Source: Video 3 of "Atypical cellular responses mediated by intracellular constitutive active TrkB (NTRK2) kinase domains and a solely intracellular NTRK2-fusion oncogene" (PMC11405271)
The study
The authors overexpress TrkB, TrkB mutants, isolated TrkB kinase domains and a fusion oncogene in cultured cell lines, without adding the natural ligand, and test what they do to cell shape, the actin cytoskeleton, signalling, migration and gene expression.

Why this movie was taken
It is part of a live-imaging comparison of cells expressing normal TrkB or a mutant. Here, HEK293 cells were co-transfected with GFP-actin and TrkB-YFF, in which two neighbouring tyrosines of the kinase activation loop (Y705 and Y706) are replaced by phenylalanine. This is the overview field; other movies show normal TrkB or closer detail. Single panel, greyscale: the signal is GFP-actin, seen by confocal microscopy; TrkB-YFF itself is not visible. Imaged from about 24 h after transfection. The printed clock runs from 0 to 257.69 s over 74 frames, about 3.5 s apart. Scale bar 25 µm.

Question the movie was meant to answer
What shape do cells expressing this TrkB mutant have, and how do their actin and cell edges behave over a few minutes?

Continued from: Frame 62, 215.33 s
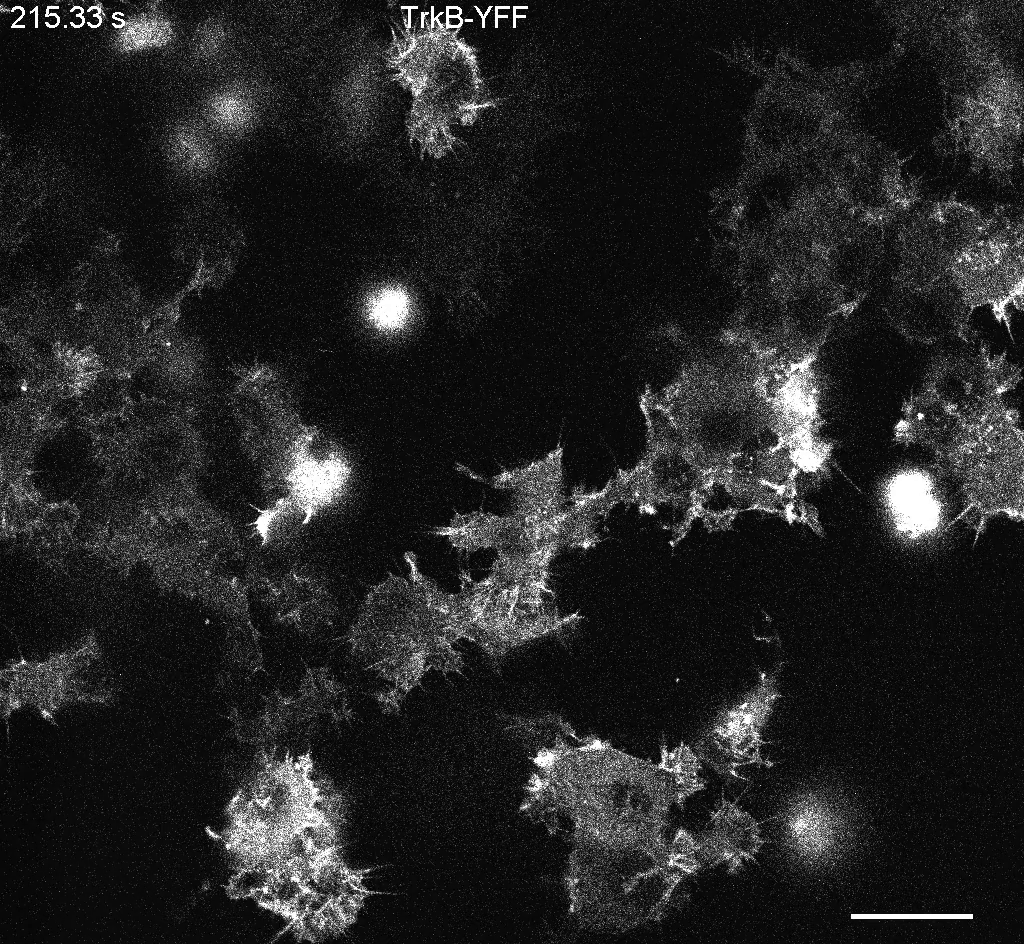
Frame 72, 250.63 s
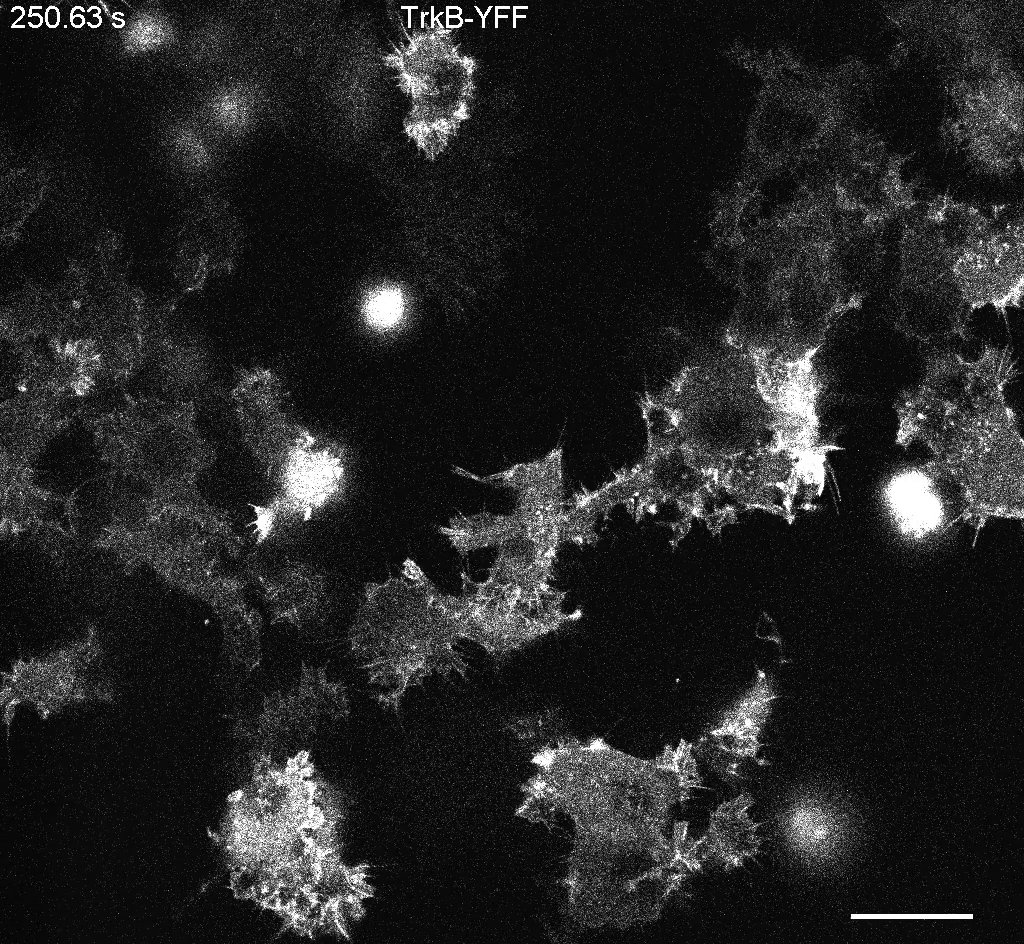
The cells keep cycling actin through short-lived protrusions, but one now changes as a whole. The isolated cell builds a thick actin rim: its strongly labelled area stays near 27 µm² to 226 s and then doubles by 250 s, while its long side spike is lost and its outline shrinks by nearly a tenth. Cells elsewhere do not brighten in the same way, so the change belongs to this cell, probably withdrawal of its margin with actin packed into a contractile or ruffled rim.

The brightest cell of the cluster reopens its compact knob: by about 233 s it has splayed into a spiky fan. The thin spike pointing into open space swings around its fixed base between 233 and 240 s and comes to lie beside a steeper spike that appeared at 229 s, so the nearly parallel pair, about 8 µm long, includes a bundle that pivoted rather than grew.

The broad cell sends up a spike about 8 µm long at 222 s from the bright base its earlier peak left behind. It appears within one 3.5 s step, so it too probably swung into the section; it then turns upright and shortens over roughly 20 s to that base, as expected when retrograde flow or disassembly outpaces tip assembly.

The tapered cell's distal outline persists in the same place, its crossbar brightening until about 240 s and then fading, which fits thin membrane still anchored beyond the cell with a little actin in its rim.

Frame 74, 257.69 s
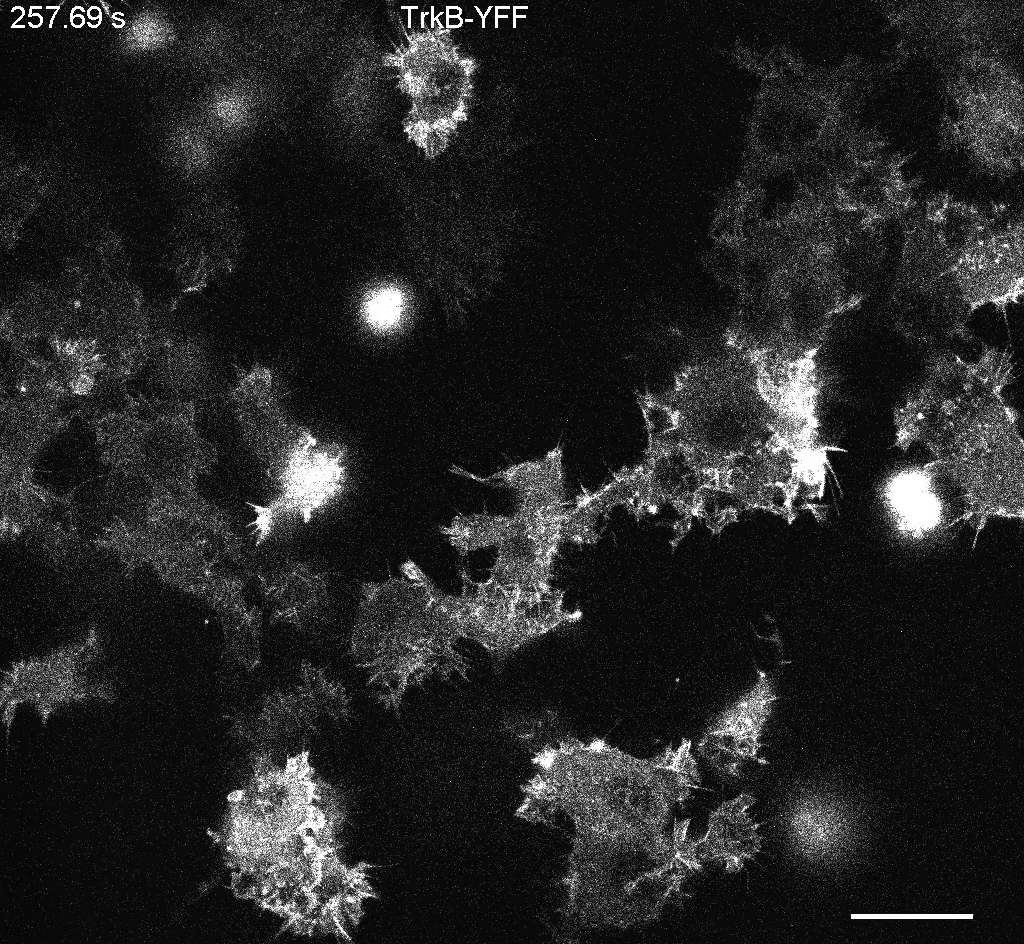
The cells end the movie as they began, most of them spread and in place, with actin-rich edges still being rebuilt; most marginal structures change little in these last 7 s. On the brightest cell of the cluster, the steep, nearly parallel spikes hold their length and direction, as expected of crosslinked bundles whose tip assembly roughly balances retrograde flow. The isolated cell keeps its thick actin rim.

The tapered cell's faint distal outline is closed at 254 s but interrupted one 3.5 s step later, while the bright process tip below stays put. The same outline was also incomplete at 212-226 s and closed again, so a thin strand shifting in the optical section explains this better than breakdown, and a single last frame cannot settle it.

Over about four minutes, cells in this TrkB-YFF field keep filopodia-like spikes and ruffles that form, fold and vanish without visible body migration. Loss of Y705 and Y706 therefore does not freeze the edge, if these cells express the mutant. Whether it alters shape or edge activity requires comparison with normal TrkB and GFP-actin-only cells.

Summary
When TrkB is active, its paired kinase domains phosphorylate each other's activation loop, and the signal can reach the Rho-family GTPases that steer actin. YFF removes two of those tyrosines. GFP-actin shows what the edge does, but not TrkB activity.

Most in-focus cells stay spread and keep their position for 257 s while actin at their margins turns over. The tapered cell's longest filopodium grows at about 0.07 µm/s to about 40 s, like filopodia in HeLa cells [PMC6689027]. It then shortens, holds near 12 µm from about 113 to 148 s, and is almost gone by 205 s. From about 55 s the tapered cell itself draws in, losing about 40% of its actin footprint; its bright process tip ends about 7 µm farther back, leaving a thin outline. The broad cell gathers actin into a spiked peak by 145-155 s and then runs it down, keeping a bright base that raises further spikes. The brightest cell of the cluster shows folds sharpening near 113, 159 and 173 s, curls one into a knob by 205 s and reopens it as a spiky fan by 233-250 s. The isolated cell doubles its strongly labelled rim between 226 and 254 s. Gradual changes fit assembly, retrograde flow and disassembly; several abrupt ones are preformed bundles or folds swinging, since haze sharpens in place (95-113 s) and one spike visibly pivots (233-240 s).

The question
Cells in this TrkB-YFF field are mostly flat and irregular or polygonal, often touching neighbours; one is clearly tapered. The few round, bright cells are out of focus; one turns by roughly 80° without elongating, so it is probably loosely attached. Edges carry spikes and ruffles that change within seconds to tens of seconds (67, 155, 215 and 257.69 s). In the paper's companion overview of normal TrkB, many cells are instead rounded, with smooth cortical actin, and the detail movie shows some bulging or blebbing; only a minority are spread and spiky. The contrast fits a need for the two tyrosines in TrkB-driven rounding. It rests on one overview field of each, TrkB is unseen in both, and there is no GFP-actin-only or expression control, so the movie cannot show whether YFF cells merely look like untransfected ones.

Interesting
First, one cell's folds repeatedly leave and re-enter the section (113-250 s), so cells may reuse preassembled actin instead of building it anew. I am fairly sure of the swinging, less of the reuse. Fast z-stacks with photoactivatable actin would test it.

Second, two cells compact in different ways: the tapered cell withdraws and leaves a thin rim behind, and the isolated cell packs actin into a thick rim late on. The field as a whole does not lose its thin protrusions, so a general light effect or focus drift is less likely. Local contractility is my guess, with low confidence; myosin II imaging with and without a ROCK inhibitor would help.

Third, lamella in the central group withdraws, leaving spikes across a gap (by 95 s) that later closes, while another actin-edged opening between cells enlarges to the end. Contacts may be remodelled locally while others hold. I am fairly sure of the openings, unsure of the mechanism. Membrane and cadherin markers would show whether adhesions separate, and tagged TrkB-YFF whether the mutant matters.

